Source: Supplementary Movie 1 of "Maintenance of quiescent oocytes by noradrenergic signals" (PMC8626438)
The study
The authors test what octopamine and its vertebrate counterpart norepinephrine do in the ovary and to oocytes, using the worms Caenorhabditis elegans and C. remanei, the fly Drosophila melanogaster and zebrafish, including mutants that cannot make these signals.

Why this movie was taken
It is the wild-type C. elegans reference for two companion movies of octopamine-synthesis mutants (tbh-1 and tdc-1). A young adult hermaphrodite carrying its own sperm (0 or 1 embryo at selection) was anaesthetised for 30 min in M9 buffer with 0.01% tetramisole, then its gonad was filmed to follow gonadal sheath contraction and ovulation. Oocytes develop inside the contractile sheath, next to the spermatheca, where sperm are stored. Single grey panel of transmitted light (it looks like DIC), no fluorescent marker, no labels. The methods give 20 frames/s for 60 min; the supplement says playback is 10 times the recorded speed. The exact interval in this file is unsure, and no clock or scale bar is shown.

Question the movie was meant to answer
How do the oocytes and the surrounding gonad behave over time in a wild-type worm with sperm present, for comparison with the mutants?

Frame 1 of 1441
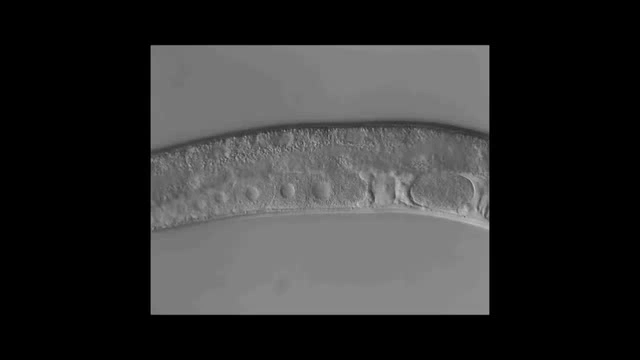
A *C. elegans* oocyte assembly line occupies the ventral half of this anaesthetised hermaphrodite. In the proximal gonad arm, oocytes arrested in meiotic prophase line up in single file and enlarge toward the spermatheca, wrapped in thin, contractile sheath cells. In other work, major sperm protein released by sperm triggers maturation of the most proximal (-1) oocyte: its nuclear envelope breaks down, its cortex rearranges, the sheath contracts harder and faster, and the distal spermatheca dilates and is pulled over it. Fertilisation follows inside, and the embryo passes to the uterus. This wild-type worm, with its own sperm and octopamine synthesis intact, sets the normal rhythm for comparison with the mutants.

At the start, the line is loaded and ovulation has not begun. Several oocytes show smooth, round nuclei that exclude the yolk granules, and these get larger toward the spermatheca. The largest nucleus still has a clear outline, so that oocyte has probably not undergone envelope breakdown; it lies away from the spermathecal end of what I take to be the -1 oocyte, consistent with the distal nuclear migration that precedes maturation. The folded spermatheca beside it holds no oocyte. Beyond it, a smooth-edged oval, probably a young embryo in the uterus, suggests a recent ovulation.

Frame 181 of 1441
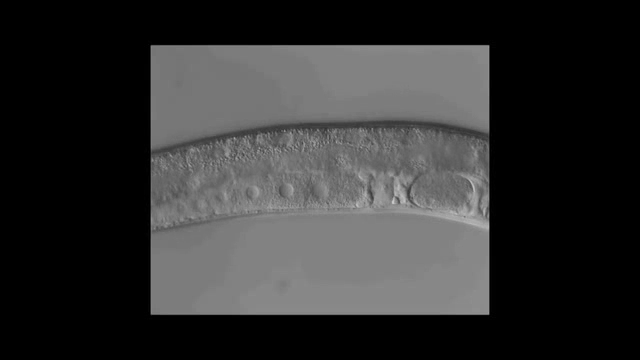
The -1 oocyte is still waiting in prophase, under a sheath that contracts only weakly. Its nucleus softens, almost vanishes for a few frames, then returns as a large pale disc that still excludes yolk granules. Structures at other depths change at the same moments, so focus explains this; an envelope that had broken down would let granules in and would not recover. The -2 and -3 nuclei stay smooth and distinct.

The sheath's activity shows in the cells it wraps. The -2 oocyte jogs back and forth by a few percent of its nuclear diameter between sampled frames, while the -3 nucleus, intestine and embryo hardly jitter. This fits weak basal contraction around the most proximal oocytes, although the frames are too far apart to count contractions. One larger shift carries the whole body and is not sheath action.

No maturation step has followed. The -1 oocyte remains elongated and pressed against its neighbours rather than rounding up, and the spermatheca stays folded and empty.

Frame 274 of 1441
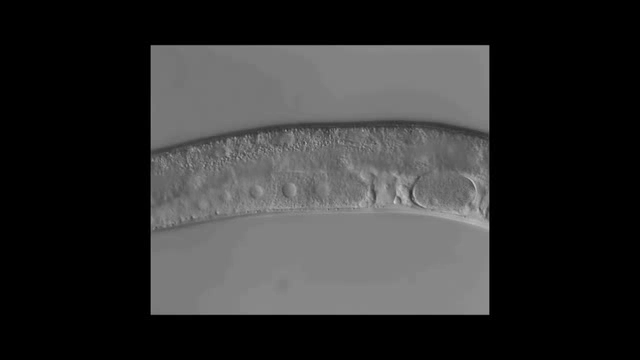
The -1 oocyte is still waiting. Its nucleus persists as a pale, soft-edged disc in about the same place in the cell, whereas a breaking envelope should let yolk granules invade and erase it. The nuclear envelope is therefore probably still intact. If the file spans the full 60 minutes, this interval lasts about four minutes, long for an unfinished breakdown.

The oocytes, spermatheca and embryo drift slowly the same way, the oocytes a little farther than the embryo, so most of this is whole-body drift. On top of it, the -2 oocyte keeps up the same faint back-and-forth motion as before, while the -3 nucleus, intestine and embryo hardly jitter. Basal sheath contraction therefore continues at low amplitude without building up, as expected before maturation. The -1 oocyte stays elongated against its neighbour, and the spermatheca remains folded and empty.

The uterine embryo remains undivided. Faint clear patches near its two ends could be pronuclei, but they are too indistinct to stage it.

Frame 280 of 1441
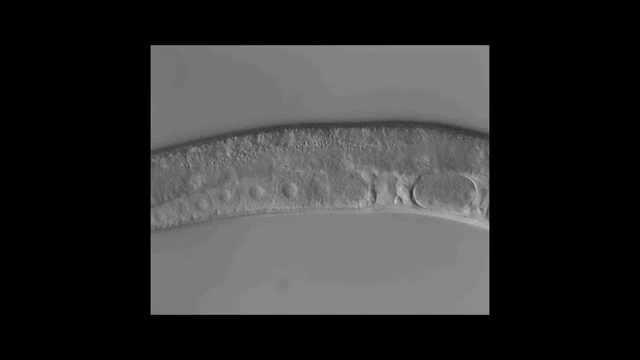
The -1 oocyte has not ovulated, but its nucleus again needs watching. The pale, soft-edged disc near its distal side gives way to a mottled patch with no clear rim, while the -2 and -3 nuclei remain recognisable. Yolk granules would invade the nucleus this way once its envelope failed. However, the focal plane moves deeply and then largely returns, and nuclei farther up the arm end up clearer than before, so the new plane may simply graze the -1 nucleus. Over a span of seconds, breakdown is possible but unproven.

No mechanical response has followed. While the focus is shifted, the walls on both sides of the -2 oocyte run nearly straight, so these cells are still pressed flat together and the -1 cell is not rounding. The spermatheca remains folded and empty, and no strong sheath contraction displaces the oocytes. The uterine embryo is unchanged.

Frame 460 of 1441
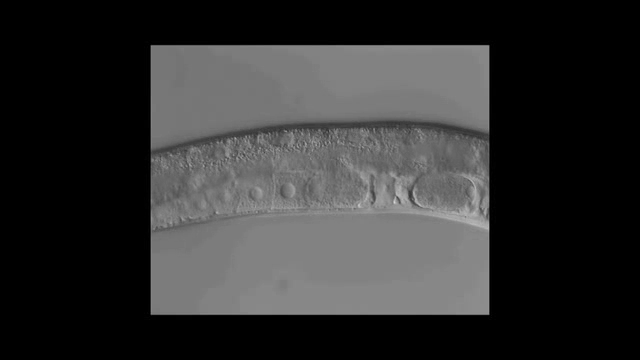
The -1 oocyte is probably maturing, and the sheath around the arm begins to contract harder. Early in the interval the nucleus loses its disc: granular texture replaces the smooth patch at a focus where the -2 and -3 nuclei stay crisp, which favours envelope breakdown, at about 12 to 14 minutes if the file spans 60. Soon afterwards the -2 and -3 oocytes begin to jog back and forth along the arm about three times more strongly than before, while the intestine and embryo stay still. That local motion reports stronger sheath contraction. In other work, signals from sperm and the maturing oocyte drive it.

Rounding follows. The distal face of the -1 cell bows into a convex arc from roughly mid-interval, while the wall between the -2 and -3 oocytes stays nearly straight, so cortical rearrangement is probably pulling the cell away from its neighbour. The spermatheca remains empty, so ovulation has not begun.

The embryo advances too. A clear, round nucleus emerges at its end away from the spermatheca, probably the paternal pronucleus, since the end that enters the spermatheca first usually receives the sperm; this would place the embryo at or near the end of meiosis. The opposite end is slightly uneven, possibly from cortical ruffling.

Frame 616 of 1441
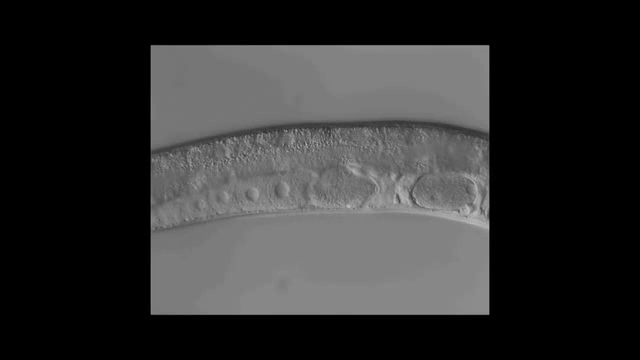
The sheath's contractions reach their peak, and the -1 oocyte finishes rounding and begins to press into the spermatheca. Through the middle and later part of the interval the -2 oocyte swings back and forth by about a tenth of its nuclear diameter between sampled frames, roughly five times its earlier motion, and the -3 oocyte swings less. The intestine and embryo stay still, so this is local sheath activity, rising before ovulation as expected.

The -1 cell's distal face holds a convex arc, separating further from the -2 oocyte, and its pale nuclear area becomes hard to distinguish, consistent with envelope breakdown. Forward movement comes last: the oocyte bulges dorsally and its leading end tapers into the spermathecal entrance, while the far spermathecal end and embryo barely move. The sheath probably squeezes the oocyte forward and pulls the entrance over it; meanwhile the -2 and -3 oocytes are displaced distally. The oocyte has not yet entered fully.

In the embryo, a small, faint clear spot near the spermathecal end persists opposite the established nucleus. It is probably the maternal pronucleus, forming after meiosis.

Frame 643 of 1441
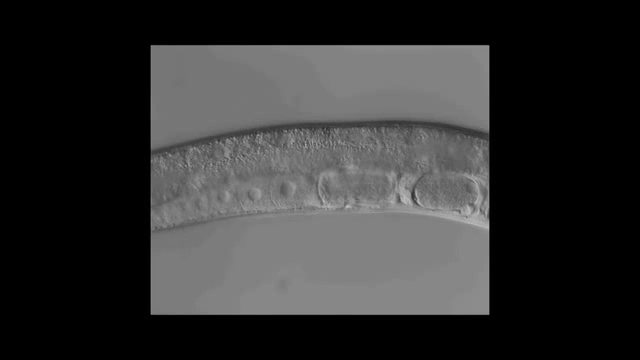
The -1 oocyte ovulates: it leaves the gonad arm through the spermathecal entrance, which then closes behind it. Its tapered leading end first pushes forward by about a quarter of an embryo length and becomes blunt. The bright dorsal fold opens into a smooth wall, and a sharp curved rim appears behind the trailing end. This order fits sheath contraction driving the oocyte forward while the distal spermatheca dilates, slides over it and closes. The previously pleated spermatheca is now stretched over the cell, which is moulded into a blunt-ended cylinder; whether the spermatheca holds all of it, or the front already reaches beyond the spermathecal-uterine valve, is unclear. If the file spans 60 minutes, this takes about one minute, far faster than the preceding rounding.

Sperm meet the oocyte here, so fertilisation is probably under way, although neither sperm nor fusion is visible. The -2 nucleus moves slightly toward the spermatheca at the end, as expected when this oocyte fills the vacated place. The embryo is nudged slightly away and stays undivided; its second, presumed maternal, pronucleus is hard to see, possibly because of a focus change.

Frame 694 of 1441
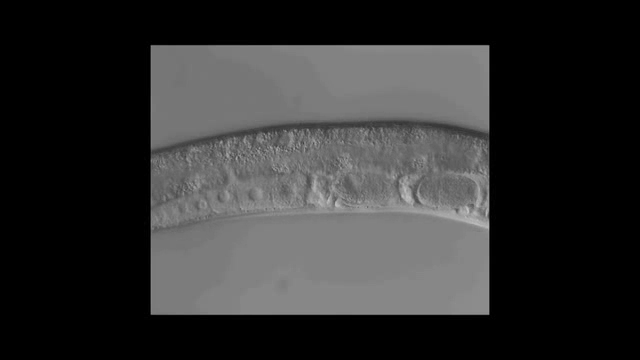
The spermatheca empties, passing the newly ovulated and probably fertilised egg into the uterus. At the start, the egg looks pinched at mid-length, so its front was probably already across the spermathecal-uterine valve. The distal wall then folds inward and the trailing lumen shrinks to a small remnant, while the egg's leading end hardly moves; the egg becomes shorter and more compact. This fits actomyosin contraction of spermathecal cells pushing the contents through an open valve. Most of it happens early (about 40 s if the file spans 60 minutes), followed by slower pleating of the empty sac. The result is that the spermatheca has slid distally over the egg more than the egg has travelled.

The refolded spermatheca now separates egg from oocytes. The former -2 oocyte has become the new -1, and it still swings back and forth strongly, so sheath contraction outlasts the ovulation itself. Its nucleus stays round until a late focus shift blurs it, so maturation cannot be inferred. The older embryo remains undivided; its nucleus fades with the same focus change.

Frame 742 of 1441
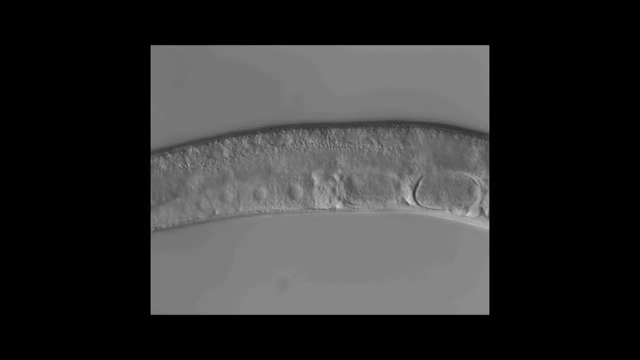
The ovary returns to its waiting phase, and the sheath quietens. The swings of the oocytes fade through the interval until they are hardly detectable, ending the burst of contraction that surrounded ovulation. The new -1 oocyte has an intact nucleus: a smooth, round nucleus that excludes granules reappears early and persists through several changes of focus, so its earlier blur was optical rather than envelope breakdown. The cell is still box-shaped, with a straight wall against the -2 oocyte, and shows no cortical rounding. Its nucleus sits near the middle of the cell, so it has probably not made the distal migration described earlier. Proximity to sperm alone has not yet triggered visible maturation, probably because the oocyte still needs to grow and respond to sperm signals.

The emptied spermatheca remains collapsed and pleated, becoming slightly more compact, as expected if residual actomyosin tension keeps it closed. The new egg stays beside it without further travel. The older embryo remains undivided; its nucleus at the far end returns to view with the focus shift, confirming that its fading was not a biological loss.

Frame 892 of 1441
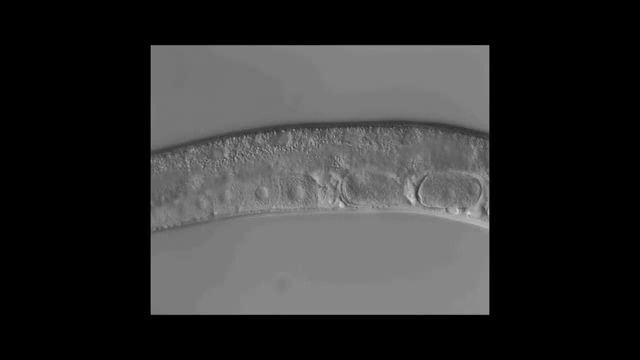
The older embryo begins pronuclear migration, while the ovary beside it is at rest. The faint clear spot near the spermathecal end starts to move about a quarter of the way into the interval and creeps toward mid-embryo, covering roughly a seventh of the embryo's length. The paternal pronucleus stays at the opposite end, growing clearer. This continuous course supports the spot being the maternal pronucleus. In other work, migration starts slowly like this, before microtubules from the sperm-derived centrosomes, with dynein, draw it across. The pronuclei have not met, and the embryo is undivided. A tiny bead at the spermathecal-side rim could be a polar body, which would support that end as the maternal, anterior one.

The newer egg keeps its place, with its front edging slightly toward the older embryo. Its curved rim next to the spermatheca becomes clearer, possibly because its eggshell is forming, although focus may contribute.

The -1 oocyte shows no rounding, and its sheath is almost still. Its nucleus remains near the cell centre and blurs at the end while the -2 nucleus stays sharp; given the earlier false alarms, this is not yet evidence of breakdown. The spermatheca remains folded and empty.

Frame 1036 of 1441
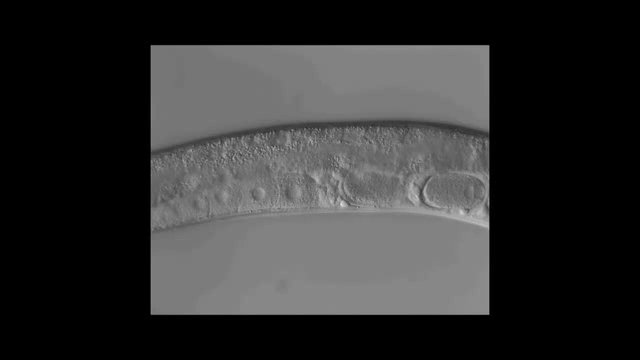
The older embryo brings its two pronuclei together. The maternal pronucleus creeps on near mid-embryo, then crosses about a quarter of the embryo's length quickly to the paternal one, which stays near the end away from the spermatheca. They touch about two thirds of the way through the interval and then press together with a flat, sharp border. In other work, a slow early phase gives way to a fast phase of tens of seconds, pulled by dynein along microtubules from the sperm-derived centrosomes (PMC5838244). The slow-then-fast course fits. If the file spans 60 minutes, the fast phase takes about a minute and a half. This directed approach settles which pronucleus is which and makes the end away from the spermatheca the presumptive posterior. The pair has not yet moved to the centre, and the embryo is undivided.

The -1 oocyte's nucleus is smooth and round again, so its blur in my last note was optical. The cell keeps its broad contact with the -2 oocyte, its sheath is almost still, and the spermatheca remains folded, so neither maturation nor ovulation is evident. The newer egg stays beside the spermatheca, while the older embryo creeps slightly farther from it.

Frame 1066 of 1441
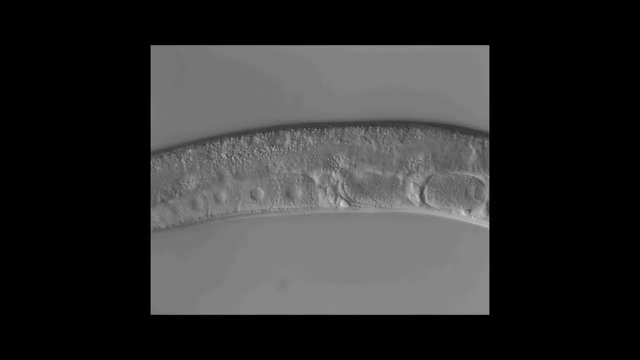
The older embryo holds its two pronuclei together near the presumptive posterior end, in the pause between meeting and centration. The border between them stays crossways to the embryo's long axis, and the pair makes no clear advance toward mid-embryo. In other work, the centrosomes sit at this border, and microtubule pulling forces then centre the pair and turn it about 90°, aligning the future spindle with the long axis. Neither movement is evident yet. If the file spans 60 minutes, this interval is only about 75 seconds, so the short wait is not abnormal.

The ovary remains between ovulations. The -1 oocyte's nucleus softens at the end, but the distal nuclei change in appearance too, pointing to a focus shift rather than envelope breakdown. Its wall with the -2 oocyte now appears curved, bulging toward the spermatheca. That is opposite to the distal bulge of the earlier rounding oocyte, so it does not indicate maturation. The folded spermatheca and the newer egg show no clear change.

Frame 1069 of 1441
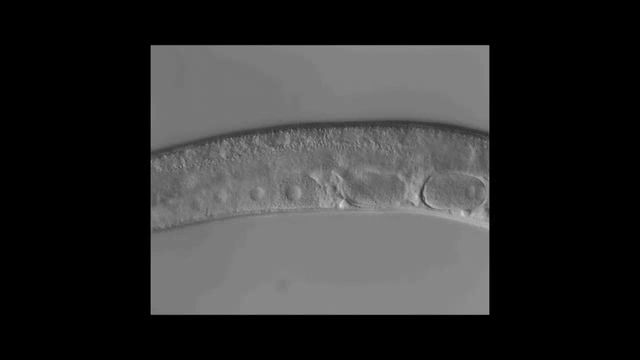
The reproductive tract is essentially unchanged over these few seconds, and the shift in focal plane settles the state of the -1 oocyte. Its nucleus comes back as a large, smooth-rimmed disc that excludes yolk granules, so the envelope is intact and the softening in my last note was optical. The cell is still arrested in prophase. The curved wall against the -2 oocyte disappears in this plane while both nuclei stay clear. Its bulge toward the spermatheca may therefore belong to one depth of the cell contact, and says little about cortical tension.

In the older embryo the pronuclei remain pressed together near the presumptive posterior end, with their border still crossways, so centration and rotation have not visibly begun. The newer egg keeps its position and shape; its end facing the older embryo is only better defined at this depth. The spermatheca stays folded and empty, with no sign of sheath contraction displacing the oocytes.

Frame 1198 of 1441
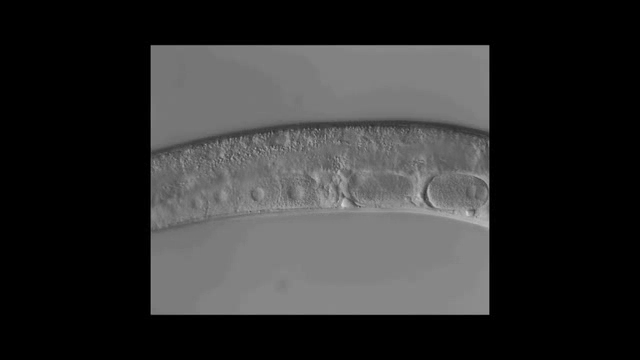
The older embryo begins to centre its joined pronuclei, slowly. The pair holds still while the embryo's rim shifts steadily away from the spermatheca, leaving the pronuclei about a twentieth of an embryo length or slightly more closer to mid-embryo. Focus is nearly constant over most of the interval, and the embryo's far end moves along with the rim, so a real displacement inside the embryo is more likely than a focal effect. The border between the pronuclei stays crossways and sharp, so rotation is not evident and neither envelope has clearly broken down. If the file spans 60 minutes, more than five minutes pass here, a slow course that might reflect anaesthesia.

The newer egg lengthens toward the older embryo: its leading end advances by about a tenth of an embryo length and becomes a smooth, rounded curve, while its trailing end shifts less. It may be relaxing from the compact shape left by the spermatheca, and it narrows the gap to the older embryo. A faint pale patch near the spermathecal end could be a forming maternal pronucleus, but it is too indistinct to call.

The -1 oocyte's nucleus turns mottled and loses its rim while the -2 nucleus stays crisp. This begins early, as the wall between the two cells comes back into view, so focus remains a sufficient explanation. The sheath stays quiet, the cell box-shaped and the spermatheca folded, so ovulation has not begun.

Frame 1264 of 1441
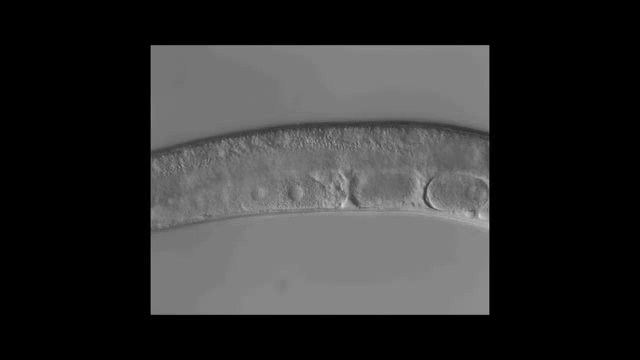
The -1 oocyte is still arrested in prophase. Its nucleus, mottled in my last note, returns as a smooth disc that excludes granules, at the same focus shift that softens the -2 nucleus and hides the wall between them, so the mottling was optical and the envelope is intact. The nucleus has not moved distally, the spermatheca stays folded, and the oocytes show almost none of the back-and-forth motion that preceded the last ovulation, so the sheath has not been roused. If the file spans 60 minutes, about 26 minutes have passed since ovulation. Unanaesthetised wild-type worms typically ovulate about every 20 to 25 minutes per arm, so this oocyte is near or slightly past its turn; tetramisole may be slowing it.

In the older embryo, the joined pronuclei make no measurable advance over nearly three minutes, and their border remains crossways until defocus softens it, so centration pauses after its slow start. The newer egg edges slightly farther from the spermatheca, and its pale patch does not resolve into a pronucleus.

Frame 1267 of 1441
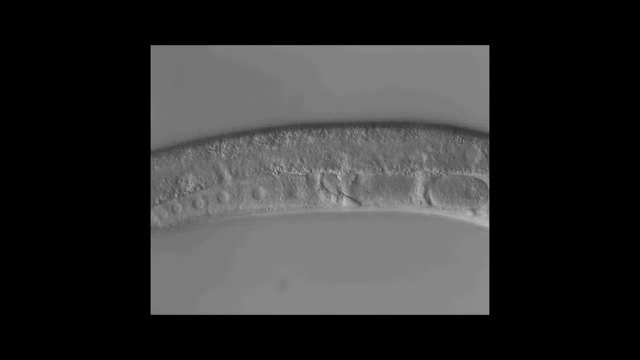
The reproductive tract is in the same state as a few seconds ago. The change is a jump in focal plane, because the -1 oocyte's nucleus fades, the embryo's joined pronuclei drop from view and the distal nuclei sharpen all at once. None of this counts as envelope breakdown or pronuclear movement.

The new plane does show the supply line behind the waiting oocyte. Several smaller oocytes lie in single file up the arm, each with a round nucleus that excludes granules, and the nuclei enlarge toward the spermatheca. Some contain a central spot, probably a nucleolus; in other work, oocytes lose it as they near maturation.

The curved wall between the -1 and -2 oocytes returns at this depth, bulging toward the spermatheca, which supports reading it as one level of the contact rather than cortical rounding. The spermatheca is still folded and empty, and the newer egg stays beside it.

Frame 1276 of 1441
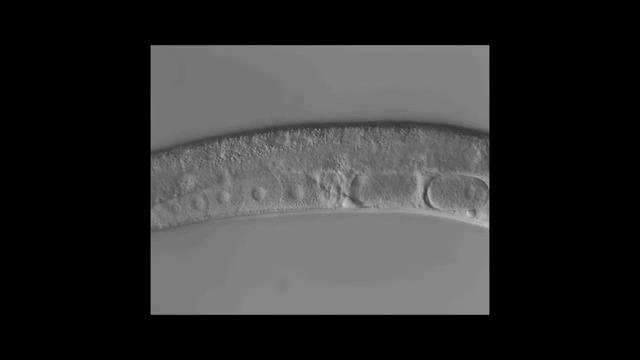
The -1 oocyte is probably still arrested in prophase. Its nucleus comes partly back as a pale, somewhat granular patch near the middle of the cell, at a focus between the two previous views, so neither envelope breakdown nor the distal migration that precedes maturation is evident. It emerges together with the embryo's pronuclei and rim, so refocusing explains the change.

The curved wall with the -2 oocyte now shows in the same view as both nuclei, so my earlier idea that the bulge belongs to a separate depth is weakened. The -2 oocyte probably does press into the -1 cell, as crowding in a loaded line would produce. A rounding -1 cell would bulge the other way.

In the older embryo, the joined pronuclei reappear where they were, in the presumptive posterior half, with the border apparently still crossways. Over roughly 20 seconds (if the file spans 60 minutes), no further centration or rotation is evident. The spermatheca stays folded, and the newer egg remains beside it.

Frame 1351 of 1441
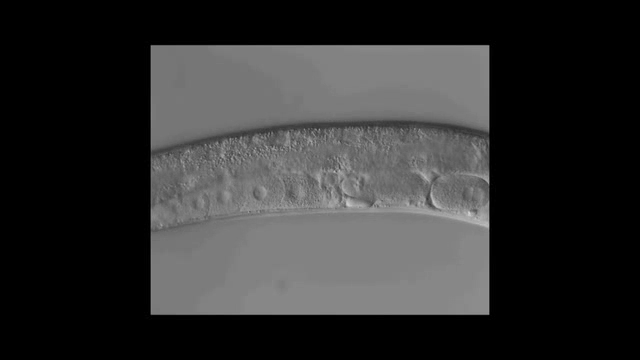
The older embryo's joined pronuclei now clearly move toward the centre. The pair shifts toward the spermatheca while the embryo's rim shifts the opposite way, and a strip of granular cytoplasm opens behind the paternal pronucleus, which had lain against the posterior cortex. Together this brings the pair closer to mid-embryo by nearly a tenth of the embryo's length. In other work, dynein pulling on microtubules of the paired centrosomes centres the pronuclei. Their border stays crossways, so the 90-degree rotation is not evident.

The newer egg is displaced from the spermatheca toward the older embryo. A clear wedge on its ventral side lengthens steadily, and a rounded, clear compartment holding a few specks forms where its end had been. Its other end fills the gap to the older embryo and pushes that embryo's rim. Growth of the clear spaces and displacement of the egg proceed together, so swelling may drive it, although uterine muscle could also act. The spaces may be uterine lumen by the spermathecal-uterine valve; the specks could be sperm or debris.

The -1 nucleus is mottled by the end while the -2 nucleus is sharp. Focus remains a sufficient explanation: the oocytes are almost still, the cell is not rounding, and no oocyte has entered the spermatheca.

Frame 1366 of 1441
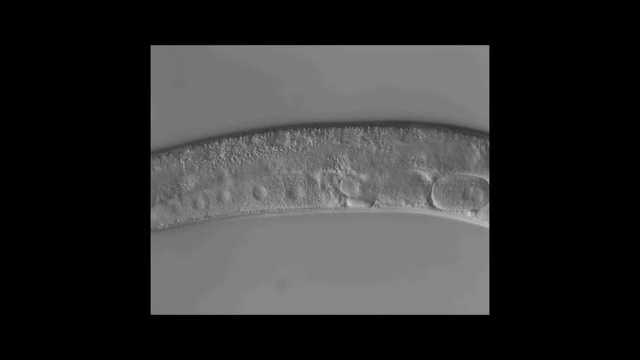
The uterus continues to rearrange around the newer egg, but modestly. The clear compartment between this egg and the spermatheca loses its internal specks and becomes a smooth, rounded pocket. The nearby ventral wedge stays sharp, so focus alone is a weaker explanation. The specks may have drifted out of plane in uterine fluid or, if they are sperm, crawled away, but no path is visible. The pocket is probably still fluid-filled lumen near the spermathecal-uterine valve.

At the other end, the gap dorsal to the contact between egg and older embryo becomes a broader curved band, and that embryo's rim moves slightly away. This fits continued gentle pressure from the egg or the uterine wall. The embryo's pronuclei stay paired and clear of the posterior cortex, with their border crossways; any further centration is too small to measure over so short a time.

The ovary remains between ovulations: the -1 nucleus is still mottled, but the oocytes barely move, the cell is not rounding and the spermatheca remains folded and empty. If the file spans 60 minutes, only about 40 seconds pass.

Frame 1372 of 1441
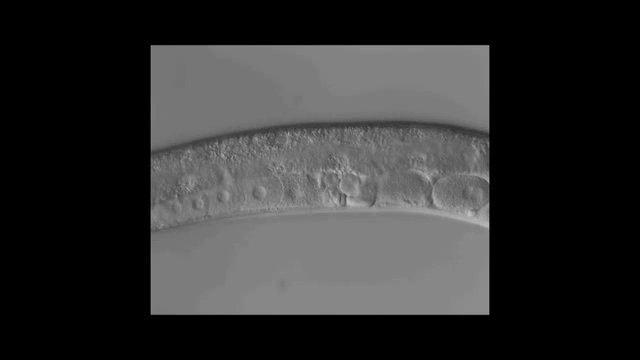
The -1 oocyte is still arrested in prophase. Midway through the interval its nucleus returns as a smooth, rimmed disc that excludes yolk granules, then turns mottled again as the smaller distal nuclei sharpen. An envelope that had broken down could not re-form this way within seconds, so the mottling in my last two notes was optical. The -2 oocyte's curved wall vanishes and returns with the same focus change, still bulging toward the spermatheca, so the -1 cell is not rounding.

In the uterus, the clear ventral wedge now continues upward into a steep, curved edge facing the newer egg. Wedge and edge together outline a second clear compartment beside the rounded pocket, filling the space the egg's end had occupied by the valve region. Because this edge appears with refocusing, it need not reflect movement in this interval. The older embryo's pronuclei remain paired, short of the centre but clear of the posterior cortex, and the spermatheca stays folded and empty.

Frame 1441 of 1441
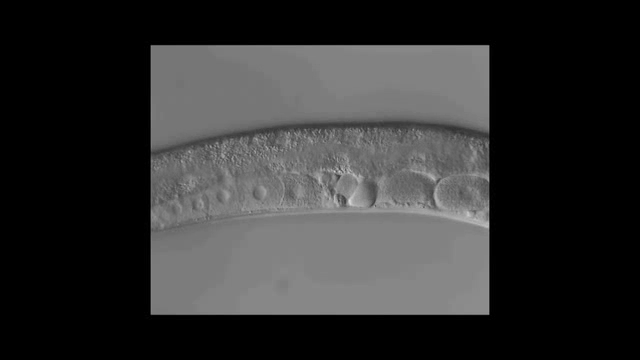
The movie ends with the ovary still waiting. The -1 nucleus stays a mottled pale patch near mid-cell at this focus, but the smooth disc seen shortly before, the lack of rounding and the almost motionless oocytes all argue against maturation. The -2 oocyte still bulges into it, and the spermatheca stays folded. Only one ovulation is seen; if the file spans 60 minutes, about 33 minutes have since passed, long for unanaesthetised wild type, so tetramisole may be slowing the rhythm.

In the uterus, the clear compartment beside the newer egg gradually loses its specks and swells into a smooth, rounded sac, convex toward the egg and flattening its border with the neighbouring pocket. Fluid accumulation could do this. The older embryo's rim is pushed slightly farther away.

In the older embryo, the joined pronuclei continue to centre and end close to mid-embryo. Their border is lost in the first half of the interval and their interior turns granular, while focus barely changes and the -2 oocyte's nucleus stays sharp. That favours pronuclear envelope breakdown before first mitosis, although rotation could also hide the border, and neither spindle nor cleavage appears.

